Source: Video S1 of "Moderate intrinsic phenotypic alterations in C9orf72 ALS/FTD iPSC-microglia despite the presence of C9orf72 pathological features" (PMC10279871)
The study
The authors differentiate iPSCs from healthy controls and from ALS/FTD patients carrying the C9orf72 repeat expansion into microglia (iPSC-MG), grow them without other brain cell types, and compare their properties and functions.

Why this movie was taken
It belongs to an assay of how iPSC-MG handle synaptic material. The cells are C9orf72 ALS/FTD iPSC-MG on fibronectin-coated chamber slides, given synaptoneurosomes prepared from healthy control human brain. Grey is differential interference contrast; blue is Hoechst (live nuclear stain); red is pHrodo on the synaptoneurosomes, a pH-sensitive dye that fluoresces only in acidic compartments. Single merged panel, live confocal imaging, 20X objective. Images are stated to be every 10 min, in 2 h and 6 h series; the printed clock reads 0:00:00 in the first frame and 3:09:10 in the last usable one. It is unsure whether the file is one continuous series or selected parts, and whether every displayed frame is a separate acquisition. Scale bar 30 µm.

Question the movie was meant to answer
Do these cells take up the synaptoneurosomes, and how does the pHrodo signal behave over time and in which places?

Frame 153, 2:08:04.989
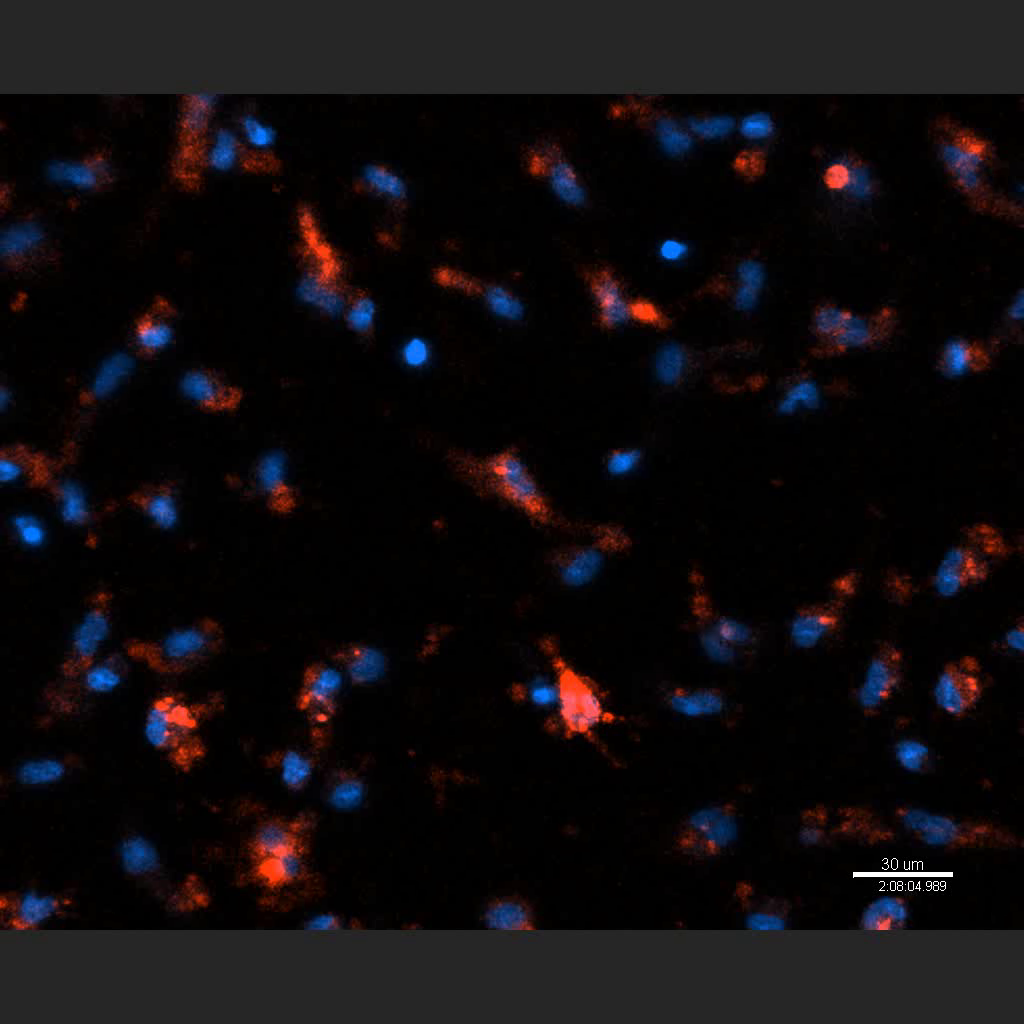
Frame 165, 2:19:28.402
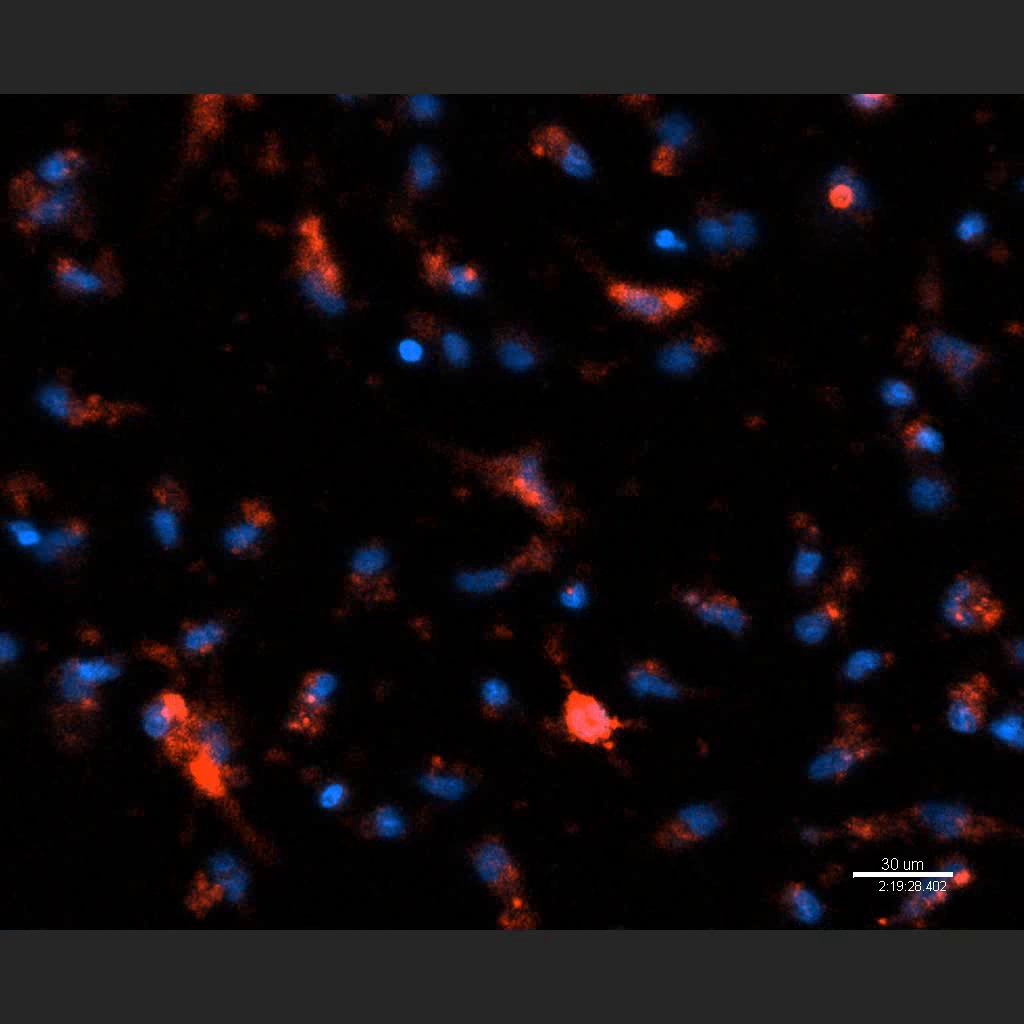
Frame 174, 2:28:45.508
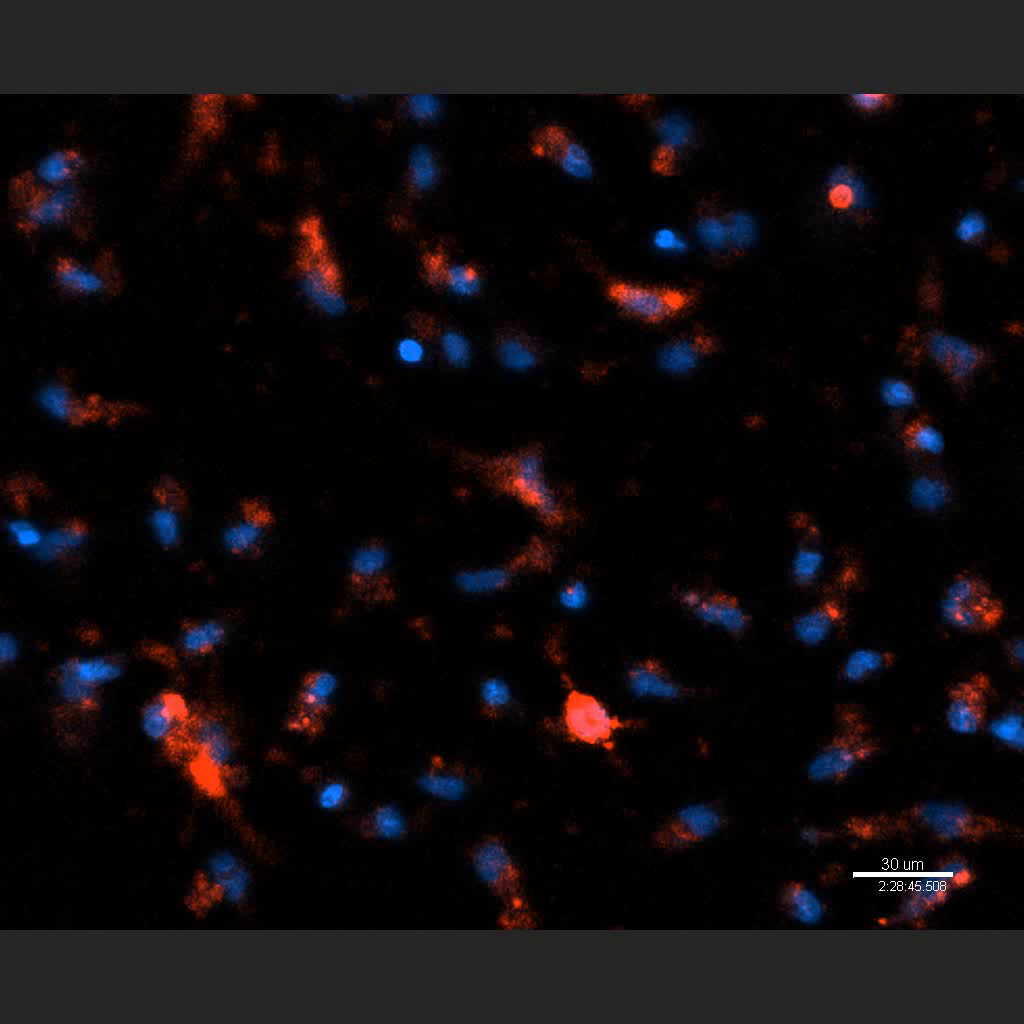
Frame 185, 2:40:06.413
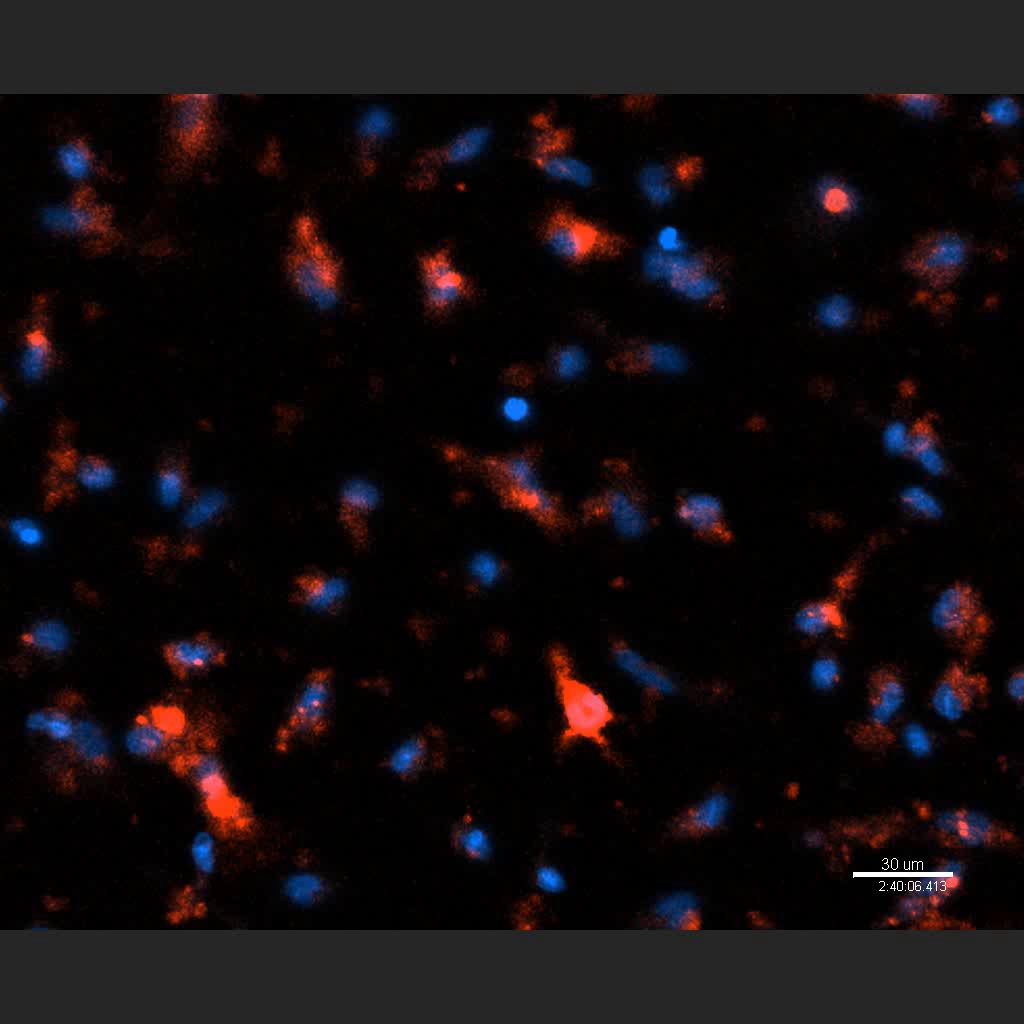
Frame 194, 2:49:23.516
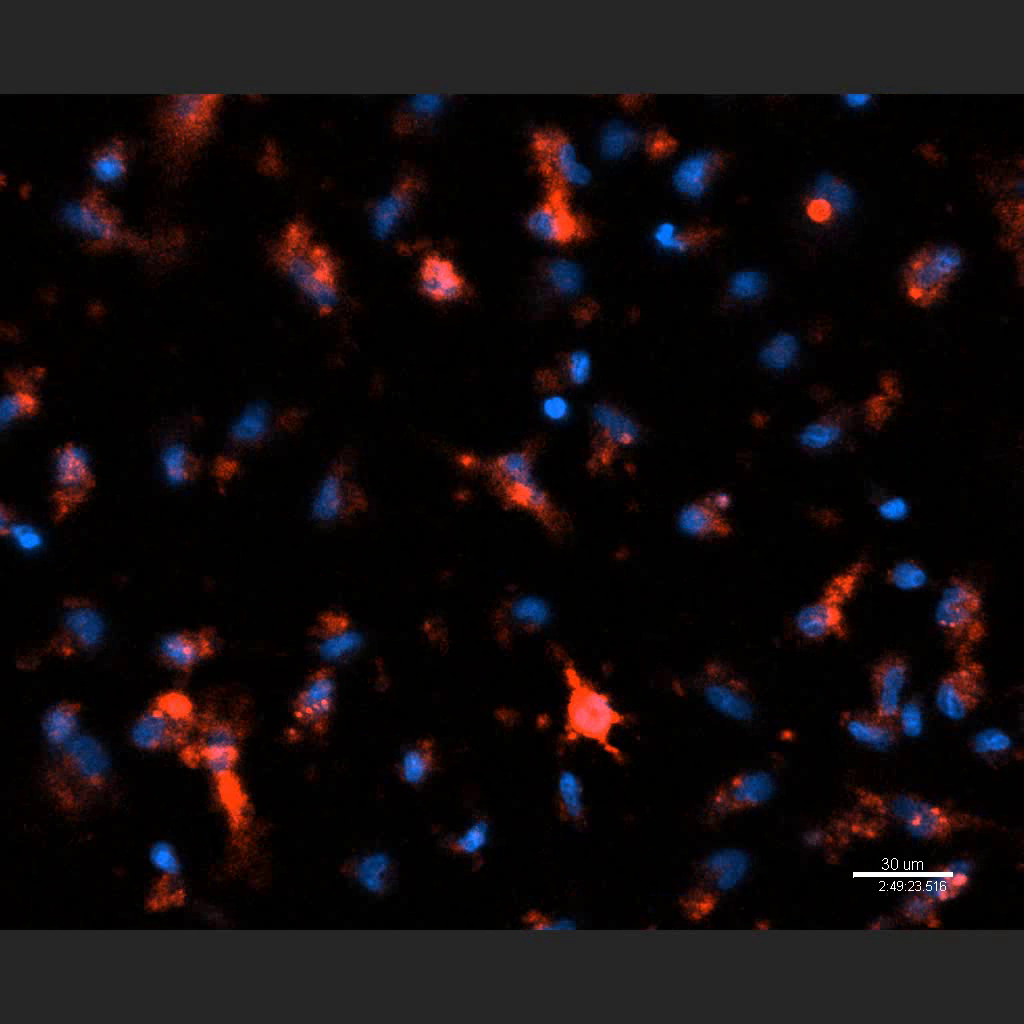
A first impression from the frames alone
Diffuse pHrodo fills whole cell shapes, including a thin fan-like lamella. Seen: in the lower central cell pHrodo covers the body and nucleus and fills a tapering process (2:30-3:09). In the bottom cell a compact mass at 1:39 is broader by 1:50, and at 3:09 weaker signal spreads into a fan resembling a lamella. Background: large phagolysosomes usually stay out of thin lamellae, and pHrodo should dim in neutral cytosol. Inference: the fill may be many tiny acidic vesicles or tubular lysosomes, dye escaping damaged phagosomes, a cell with acidified cytosol, or glare from a saturated display. Two cells passing from a compact mass to a spread signal make lysosomal damage after overload a testable idea.

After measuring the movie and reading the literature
Two overloaded microglia glow across most of cell
Two human microglia fed acid-sensitive, dye-labelled synapse fragments end up glowing across much of the cell; the picture display is clipped, so the movie cannot show whether this is many filled digestive compartments (more likely) or leaked contents.

No mechanism can be proved here: the movie has no membrane-damage, lysosome, pH or viability marker, and red is clipped at the display ceiling. The one vesicle test I could run, granularity, could not separate the fan from an evidently punctate cell.

Microglia digest what they eat inside acidic compartments, so pHrodo-labelled synaptic material should glow as separate bodies. The first reader saw two cells in which the glow filled cell shapes and suggested damaged phagosomes.

The observation is mostly there, in very few cells. Of 53 nuclei at frame 198, one is uniformly covered by red. That lower central cell has a large red mass beside its nucleus at 1:24-1:39; red covers the nucleus by about 2:19 and then fills a tapering process. In the bottom cell, weak red reaches about 10-17 um into one fan-shaped lamella, while side directions and a saturated ball give almost nothing, so the fan is not glare. "Compact mass to spread signal" holds for one of the two cells: the bottom cell's core persists (30 um2 at frame 141, 47 at 198). The window has only about six or seven time points.

I favour heavy, continuing loading of many acidic compartments, at about 65%. Red rises over the whole field. In both cells saturated area ends larger than it began. In the central cell beads appear before the fill, and red covers the nucleus from one side, with the upper third about twice the lower at 1:39-1:49, as expected of a loaded cell body lying over it. The nucleus keeps its size and Hoechst intensity.

Some measurements point the other way. The final nuclear red is uniform. The central cell's saturated area dipped from 79 to 67 um2 before growing. Between frames 141 and 153 the bottom cell's dim area doubled, 222 to 456 um2, as its core fell from 30 to 28; at the last step the core fell from 68 to 47. The fan is smoother than the punctate cell by contrast. Shape or focus change could explain these, but so could release. Leakage stays at about 15% overall, 10% for the living, nucleus-reaching form; tubular lysosomes about 10%.

The paper shows cell-shaped fill in Fig. 6 in healthy and C9orf72 cells and a similar cell in Supplementary Fig. 7C, and treats it as uptake. I read these by eye, so mutation-specificity is unsupported rather than excluded. The nearest protocol warns of rising signal, saturation and moving focus. Raw unsaturated stacks, then galectin-3 and LAMP1, would decide.

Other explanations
1. Dye or labelled fragments released from damaged phagosomes into cytosol (and nucleus): about 15%. For: uniform final fill in 1 cell; spread doubling with slight core loss in the bottom cell at one step; smooth fan. Against: pHrodo should dim at neutral pH (established knowledge); no sustained loss from either mass; one-sided nuclear gradient. Residual neutral-pH signal at high load could still clip, so it is not excluded. Untested: galectin, raw dye balance.

2. Tubular lysosomes or phagosome tubules filling the process and fan: about 10%. Phagosome tubulation is known in macrophages and dendritic cells. None resolved; untested by LAMP1.

3. Display glare alone: about 2% for the fan, against by side-direction and ball controls. Clipping does make the body look solid.

4. Dying, acidified or permeabilised cell: about 5%. Against: normal-sized nucleus, steady Hoechst, retained processes. No viability dye or pH sensor, so untested.

5. Overlap of neighbouring cells as main cause: about 3%. It contributes in the bottom group, where cells touch from about frame 163.

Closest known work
Nearest opened: PMC12274743, pHrodo synaptosomes in primary mouse microglia. Same: cargo, dye, rising signal, saturation and focus warnings. Differs: mouse cells; no whole-cell or nuclear fill in the passages read. What is left as new is only the description of 1 uniformly filled cell and 1 fan, with no cause shown.

PMC7984381 (opened): review naming phagosome tubulation, damage and leakage with their tests; not this cell and cargo.
PMC9537123 (opened): stem cells reported to release engulfed apoptotic-cell contents to cytoplasm and nucleus; closest to the leak reading; different cell and cargo.
PMC9163141 (opened in passages): macrophages release soluble phagolysosome content outside the cell; different direction.
PMC13555443 (opened): C9orf72 FTD iPSC-microglia with pHrodo zymosan and changed LAMP2-A vesicles; whole-well signal.
PMC8972055, PMC10459729 (not opened; listed): lysosomal permeabilisation.

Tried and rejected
Glare as the cause of the fan: rejected with side directions and a saturated ball (the ball's fourth direction and later parts of that script failed, and the granularity part was rerun).
Granularity: punctate cell as positive control; not separable by peak density, so no conclusion.
Unsaturated red from the frame 200 DIC overlay: additive blending gave an impossible negative value for the red crescent (worked by hand), abandoned.
pHrodo balance: impossible because red clips at 255.
Automatic nucleus tracking in a check picked wrong or merged nuclei at frames 52-102 and 153; a check used hand-set seeds for 115-198.
PMC2974426 is not in the open collection.

